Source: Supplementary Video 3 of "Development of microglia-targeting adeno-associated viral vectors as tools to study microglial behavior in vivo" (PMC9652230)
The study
The authors build AAV vectors intended to express a gene in microglia of the mouse brain, using a 1.7-kb Iba1 promoter region plus target sites for two microRNAs (miR-9 and miR-129-2-3p), and test them in several brain regions, including by live imaging.

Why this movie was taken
It is an additional example of live imaging of cells expressing GFP from the vector, with no ATP application described for it. The vector was injected into the mouse cerebellum, and 7-12 days later the granule cell layer of acute cerebellar slices was filmed at room temperature with a spinning-disk confocal microscope and a 40x water-immersion objective. Single greyscale panel: brightness is GFP fluorescence, which fills the expressing cells and is not a calcium sensor. Frames were taken every 2-6 s (the exact interval for this file is not given); playback is 40 times real speed. 91 frames, 512 by 512 pixels; no clock, label or scale bar is seen in the first and last frames.

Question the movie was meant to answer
What do the shapes and positions of the GFP-labelled cells and their processes do over time without an added stimulus?

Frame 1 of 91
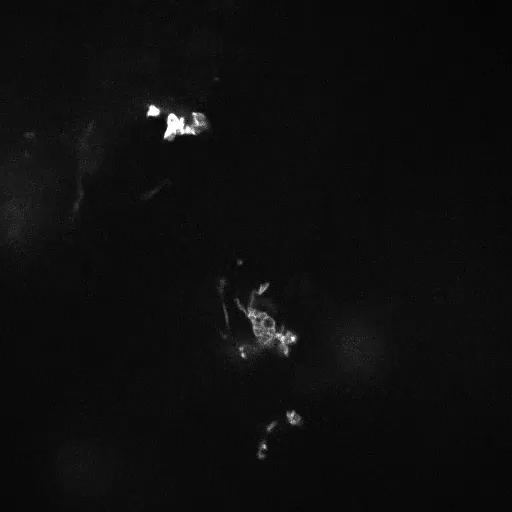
The labelled cells are probably microglia, the brain's resident macrophages, sitting among densely packed granule neurons that stay dark because they make little or no GFP. The vector's Iba1 promoter favours expression in microglia, while miR-9 and miR-129-2-3p should degrade the transcript in neurons and other non-microglial cells. In other studies, microglia survey tissue by extending and retracting actin-driven processes, steered by signals such as purines, and engulf debris; cerebellar microglia are sparser and less branched than cortical ones (PMC10198441). The movie asks how much these cells move with no added stimulus, although slicing itself raises extracellular ATP and changes microglia (PMC11208608).

The central cell has a few short processes, one ending in a swollen tip, and a lobed, ruffled margin on the opposite side of its body. Its body is crowded with round compartments that exclude cytosolic GFP, the largest about a third as wide as the body. They are most likely large vacuoles such as phagosomes or macropinosomes; the nucleus is a poor candidate, because free GFP is small enough to enter it and cells in a companion recording of this preparation have bright centres, probably nuclei. That suggests an engulfing, partly activated cell rather than a finely branched surveying one. A second, much brighter structure is lobed and shows no body of its own, so it is probably the ruffled ending of a process whose cell lies outside this thin section. Isolated pieces nearby may be other process endings or separate fragments. One frame cannot show whether anything is moving.

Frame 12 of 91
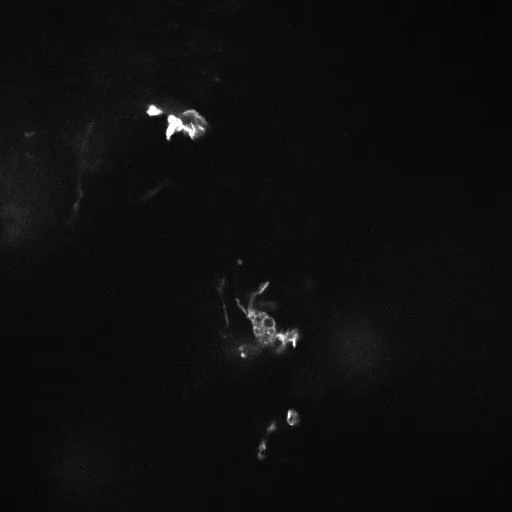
The microglia are remodelling their edges while the one visible body stays anchored, and this took only about 20-65 s (11 intervals of 2-6 s). In the central cell, the ruffled margin reshapes: its downward lobe fades from the section while a bright fold forms at the outer edge. The swollen process tip becomes slimmer and more continuous with its stalk. The vacuole-filled body and the thin neighbouring processes hardly move, so slice drift cannot explain this. Branched actin assembling and disassembling under the membrane probably drives the ruffling.

The very bright process ending spreads one lobe into a rounded, folded veil around a dimmer interior, and the isolated piece below the central cell changes from an irregular clump to a ring with a dark centre. Both could be cups enclosing fluid or debris, as in macropinocytosis or phagocytosis, but folds moving through the thin optical section could look similar, and no internalization is visible. The persistent vacuoles fit stored compartments rather than rapidly forming ones.

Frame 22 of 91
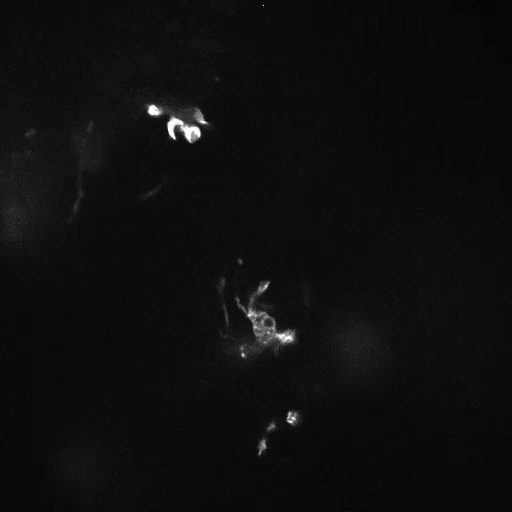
The microglia keep folding and refolding their edges without extending or migrating, in another 20-60 s or so. In the very bright process ending, the veil loses its bright folded rim and thins to a dim sheet, while the neighbouring lobes gradually become a curved arm and a rounded cup with a dimmer centre. Cytoplasm is probably shifting between folds as actin disassembles in one and assembles in another, although movement through the optical section could contribute.

The central cell draws its ruffled margin into a compact lobe closer to the body, losing about a third of its visible area on the way, and its slimmed process tip broadens again, so these changes are reversible. Its largest vacuole persists, again suggesting stored contents rather than rapid turnover. The isolated ring breaks up into several small dark pockets between bright folds, which favours continued ruffling over a stable sealed vacuole; uptake remains unproven. The thin processes stay nearly still, so motility is concentrated in the ruffled lobes and swollen tips.

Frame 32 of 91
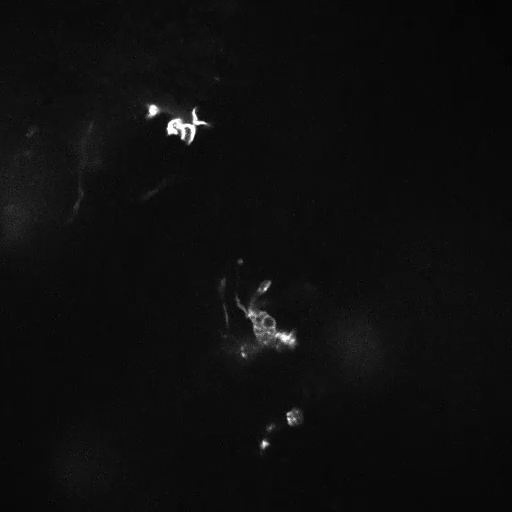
The very bright process ending is converting its broad sheets into narrow folds without moving away, over another 20-60 s. Its dim veil narrows first and then resolves into a thin, forked projection. Meanwhile the curved arm curls into a small ring, and the neighbouring rounded cup opens into two limbs around a dark gap. Actin loss within the sheet could let the membrane retract and gather cytoplasm into the remaining ridges, but a veil tilting edge-on would look much the same. The cup's opening argues against it having sealed around cargo.

The central cell's process tip now has a bright rim around a dimmer centre while its stalk fades, perhaps a small cup or vacuole, or simply a bend through the section. Its ruffled lobe changes only modestly, and its large vacuole persists. The isolated ruffled piece broadens into a rounder, more finely pocketed structure as the nearby elongated fragment shrinks to a compact, brighter spot. Nothing shows material passing between them, and the thin processes remain nearly still.

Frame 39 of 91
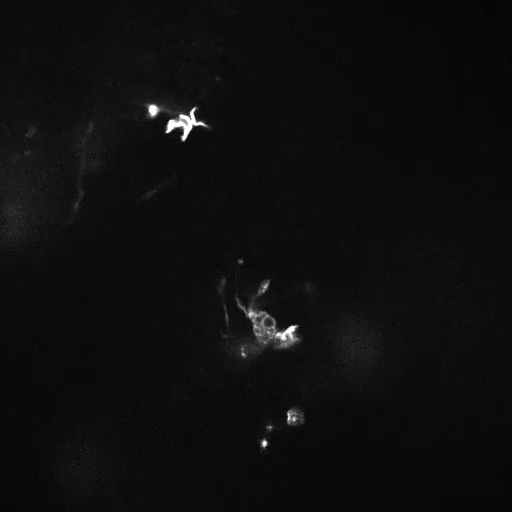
The microglia keep refolding their edges in place, with the central cell now pushing its margin outward over roughly 14-42 s. Its compact ruffled lobe raises a pointed ridge early in this interval and holds it, while a dimmer sheet spreads beneath, so the lobe grows by more than a third. New branched actin probably lifts the membrane there, since the vacuole-filled body stays put. The process tip loses its rimmed look and narrows above a stalk that stays dim, which favours a reversible fold or bend over a stable new vacuole.

The very bright process ending briefly closes a loop: its two limbs meet at their tips and enclose a dark gap about halfway through. The loop then shrinks and opens on one side, leaving a single limb with a curved blade above a notch. The small ring beside it loses its dark centre and flattens into a pointed arm. The loop resembles a phagocytic or macropinocytic cup whose rims touched, but it reopened within about 8-24 s and nothing moves inward, although it could have tilted through the section. The forked projection persists, so some folds outlast others. The isolated ruffled piece broadens slightly and rearranges its pockets, and the thin processes barely move.

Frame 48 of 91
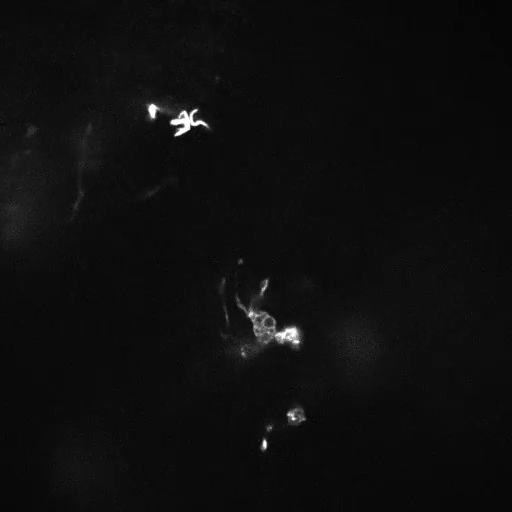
The central cell is pulling its pointed ridge back while the lobe as a whole fills out, over about 18-54 s. The ridge shortens first, then the dimmer sheet beneath it fills with bright folds, leaving a rounded, crumpled lobe still joined to the body by a narrow neck. The lobe ends slightly larger and brighter than it began, so this is not a simple retraction: actin in the ridge probably disassembled while new folds formed and cytoplasm entered across the sheet. Folds rising into the section could also brighten it. The process tip slims slightly, and the body's vacuoles keep their arrangement, with no new one visibly arriving from the lobe.

The very bright process ending curls its remaining ridges: the blade narrows and arches around a small dark gap, the lower limb swings sideways, and the forked projection bends into a hook. The compact piece beside it lengthens. The isolated ruffled piece develops sharper folds around darker pockets, again without clear uptake. The thin processes remain nearly still.

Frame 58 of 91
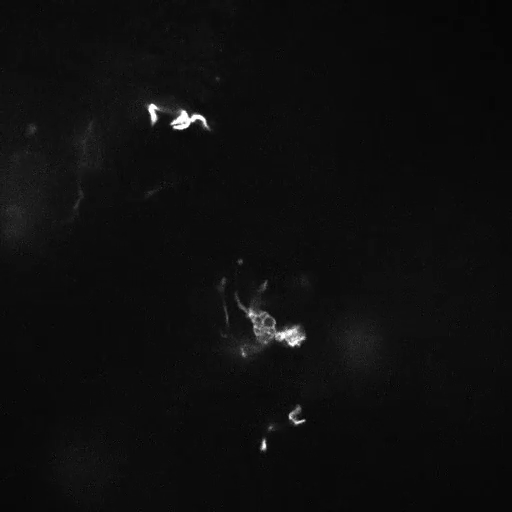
The microglia are gathering several folds into fewer, simpler ones while the central cell spreads its ruffled lobe slightly outward, over about 20-60 s. The isolated ruffled piece changes most: its pocketed interior thins and one side is lost, leaving an open crescent that then sharpens into thick ridges. That argues against the whole structure having closed around cargo, although its far wall may simply have left the section. Local actin disassembly probably let those folds collapse.

The very bright process ending gradually loses its hook and keeps a single arched arm, while its neighbouring limbs draw together into a compact lobe around a narrowing gap. Whether this gap traps anything is unclear. The compact piece beside it continues lengthening into a bent blade.

The central cell's process tip shrinks and dims, through retraction or a shift out of focus. Meanwhile its neighbouring thin process creeps outward by about a tenth of the body's width, much more slowly than the lobe refolds; it may be growing, or rising into the section. The largest vacuole persists and the body stays anchored, so edge remodelling still has no visible link to uptake.

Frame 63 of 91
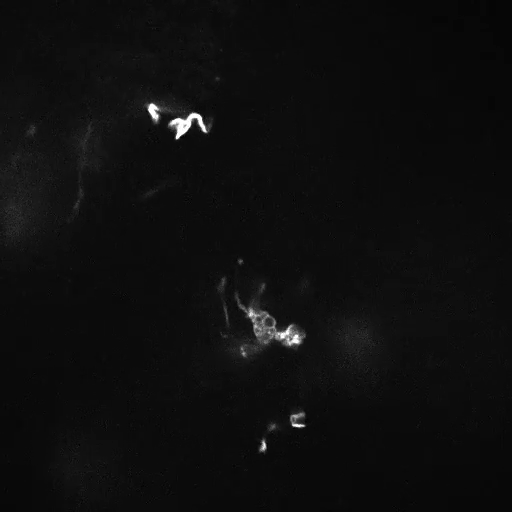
The central cell is reorganizing its ruffled lobe from a crumpled mass into rounded, thin-walled pockets over roughly 10-30 s. Folds on the lobe's upper side spread into a curved rim around a dimmer interior, while cytoplasm stays concentrated near the neck and base. This is the kind of shape a macropinocytic cup could take, with actin-supported ruffles arching over fluid, but a dome-shaped fold crossing the section would look similar, and nothing is seen sealing or moving into the body. The body's vacuoles keep their arrangement.

The very bright process ending first closes the narrow gap in its compact lobe, so that no dark compartment is visible, then pushes out a pointed protrusion from the same place. A small dark pocket reappears at the protrusion's base at the end, enclosed by bright cytoplasm in this section. It could be fluid trapped as the folds merged, or a crease between the new limbs; saturation can hide such a space, so its origin is unclear. The arched arm persists, with a faint veil appearing beside it at the end. The isolated crescent squares into a partly enclosed frame, showing that its earlier opening was reversible. The thin processes barely move.

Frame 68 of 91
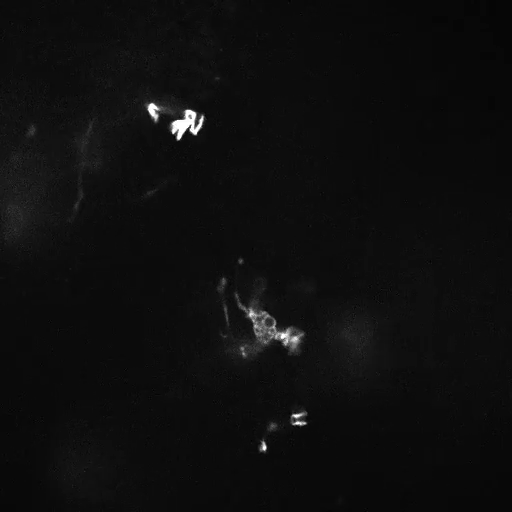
The central cell flattens its ruffled lobe back into a sheet, undoing the rounded pockets of the last interval within about 10-30 s. The curved rim dissolves gradually, and the lobe ends as a flared, dimmer fan with a new downward extension while its neck stays put. Those pockets therefore look like transient folds rather than sealed macropinosomes, although sealed ones could have left the section. The short process beside the body also changes, its slender tip spreading into a faint, rounded veil, probably as a thin sheet unfolds or tilts. The body's large vacuole persists.

The very bright process ending turns the faint veil beside its arched arm into a solid limb, making a zigzag, and only then tightens the arch into a small loop against the compact lobe. Cytoplasm probably fills the ridge as the sheet folds up; whether the loop encloses fluid is unclear. The small pocket in the compact lobe shrinks and disappears over the same interval, so it lasted only about 8-24 s, by collapsing, reopening or leaving the section. The isolated frame opens again into two nearly parallel ridges, so it too is refolding, without visible uptake.

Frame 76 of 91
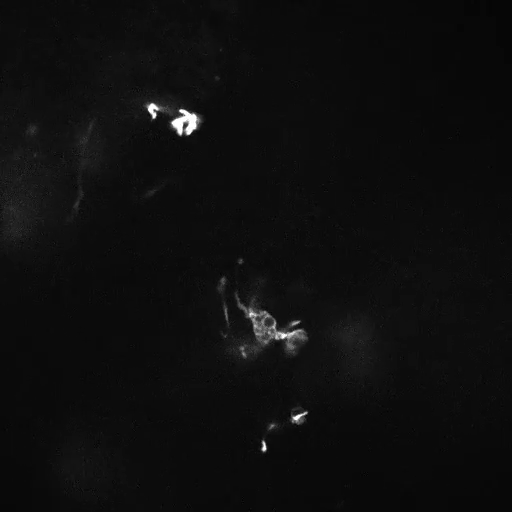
The central cell spreads its ruffled lobe into a broad, thin fan and then throws up a narrow blade from it, over 16-48 s. About halfway through, the fan and its downward flap reach roughly 30% more area than at the start while dimming, as expected if the same cytoplasm is drawn into a thinner sheet. The upper side then thickens, and the blade rises above the neck, most of it appearing within about 4-12 s. Fast actin assembly could lift such a fold, but a tilting sheet entering the section could also appear this abruptly. The rest of the lobe ends as a smooth, dim dome with a bright rim; it resembles the earlier pockets, which flattened again, so it is not evidence of uptake. The veil on the short process fades gradually, while the body's large vacuole persists.

The very bright process ending draws its zigzag limb into the compact lobe, losing the small loop and leaving stout limbs around a dark gap that still opens outward. The isolated piece replaces its two parallel ridges with one oblique ridge across a faint, rounded sheet, as if one fold flattened while the other remained.

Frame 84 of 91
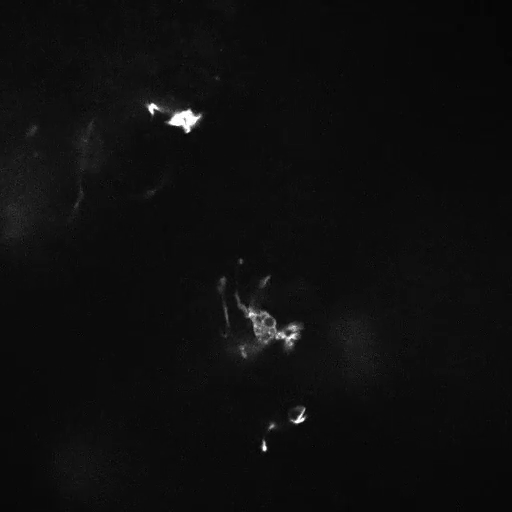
The central cell folds its blade and lobe together around a small dark pocket, over about 16-48 s. The dome narrows to a straight, bright ridge pointing outward from the neck. The blade meanwhile bends down over this ridge, and from about a third of the way through the two enclose a rounded space that is still there at the end, between short, crumpled folds. Two actin-supported ruffles meeting this way is one route to a macropinosome (PMC8355319), but the space stays in the lobe, no new vacuole appears in the body, and a gap between tilted sheets would look alike.

The cell also partly rebuilds a tip on the short process whose veil had faded. The tip is barely detectable at first, then reappears about halfway through and sharpens into a slender bulb at roughly half its original brightness, while its stalk stays dim. Cytoplasm may be refilling a refolding tip, or the process may be tilting back into the section.

The very bright process ending draws its stout limbs together, enclosing the gap early and narrowing it to a small slit, then extends pointed corners sideways; whether the slit is sealed above and below the section is unclear. The isolated piece swings its ridge steeper and thickens a curved rim at its base, giving a cup-like outline without visible uptake. The thin processes barely move.

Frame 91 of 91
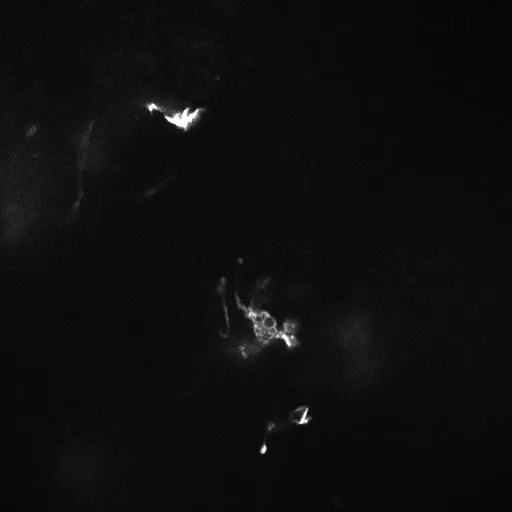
The central cell loses the pocket between its blade and ridge and reshapes its ruffled lobe again, over about 14-42 s. The pocket lasts through the first half and then disappears as the folds pull apart into a thick ridge slanting away from the neck and a faint, rounded, spotted veil above it. It was enclosed in this section for only about 18-54 s, and no new vacuole appears in the body, so collapse or reopening is likelier than uptake, although a sealed space could have left the section. The rebuilt tip bulb holds briefly and then fades steadily to a faint veil, by spreading or leaving the section.

The very bright process ending loses its slit early, then splits its upper edge into several pointed ridges, so the slit more likely merged or reopened than trapped cargo, although saturation could hide a small compartment. The isolated piece sharpens its ridge as its cup-like rim breaks up.

Across roughly 3-9 min without added stimulus, the one visible body stays anchored while ruffles and process endings refold continually, vacuoles persist and thin processes creep at most. GFP-labelled microglia in spinal cord slices likewise extend and withdraw phagocytic cups over minutes (PMC7250868). Actin-driven sampling is likely; uptake remains unproven, and slicing may contribute to the activity.

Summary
The labelled cells, probably microglia, continually fold, spread and collapse their edges while the one visible body stays put; over 90 intervals of 2-6 s (about 3-9 min), no cell migrates. The central cell's ruffled lobe draws in by about a third by frame 18 (34-102 s), fills out to a crumpled mass half again as large as at the start by frame 54 (106-318 s), thins into its widest, dimmest fan at frame 72 (142-426 s) and ends as a ridge and a faint, spotted veil at frame 91 (180-540 s). Its process tip swells, thins, fades, partly rebuilds and fades again. The very bright structure, probably a process ending because it contains no body and keeps only about a tenth of the area it sweeps, turns broad lobes into narrow ridges, limbs and loops and ends compact and spiky. The isolated piece cycles among pocketed, crescent, parallel-ridge and cup-like forms. The body's vacuoles persist throughout. In other macrophages, branched actin drives such ruffles and can form macropinocytic cups; that mechanism is probable here, but GFP shows cytoplasm rather than actin, and folds crossing the optical section contribute uncertainty.

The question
The movie answers this partly. Without an added stimulus, the central cell stays anchored and the labelled structures remodel locally and reversibly: ruffled lobes and process endings change within seconds to tens of seconds. Frames 1, 18, 54, 72 and 91 show this; frames 73-75 show the fastest blade, and frames 76-91 the process tip returning and fading. Slower changes are small: one thin process lengthens by about a fifth of the body's width between frames 41 and 65, and the isolated piece shifts by about 40% of that width. The other thin process mainly brightens after frame 60, so depth may contribute to both. Nothing shows directed migration or completed uptake. The frame interval is uncertain, and identity rests on the vector and morphology. Slice injury raises extracellular ATP and alters microglia for hours (PMC11208608), so "unstimulated" may not mean resting.

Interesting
First, fast motility is confined to certain edges: the central cell's lobe refolds while its thin processes creep at most. Actin regulators may be concentrated in the lobe. I am fairly confident of the contrast, not the cause. Fast volumetric imaging with an actin reporter, with and without the Arp2/3 inhibitor CK-666, would test it.

Second, folds repeatedly meet around small dark pockets that then vanish: in the bright ending at frames 35-39, 63-67 and 78-85, and in the central lobe at frames 79-88, lasting very roughly 8-54 s. They may be abortive macropinocytic cups or sampling without uptake; microglia in spinal cord slices form and withdraw phagocytic cups over minutes (PMC7250868). The closures and losses in this section are fairly certain, the interpretation low. Fluorescent dextran in the bath with a membrane marker would reveal sealing.

Third, the central body stays packed with GFP-excluding compartments despite vigorous ruffling. They may be stored phagosomes or slowly processed macropinosomes, perhaps induced by slicing or the vector. Persistence of the largest is clear; identity is not. It is unlikely to be the nucleus, since free GFP normally enters nuclei and bodies in a companion recording have bright centres. A nuclear dye, lysosomal and CD68 labelling, and comparison with uninjected slices and in vivo imaging would help.

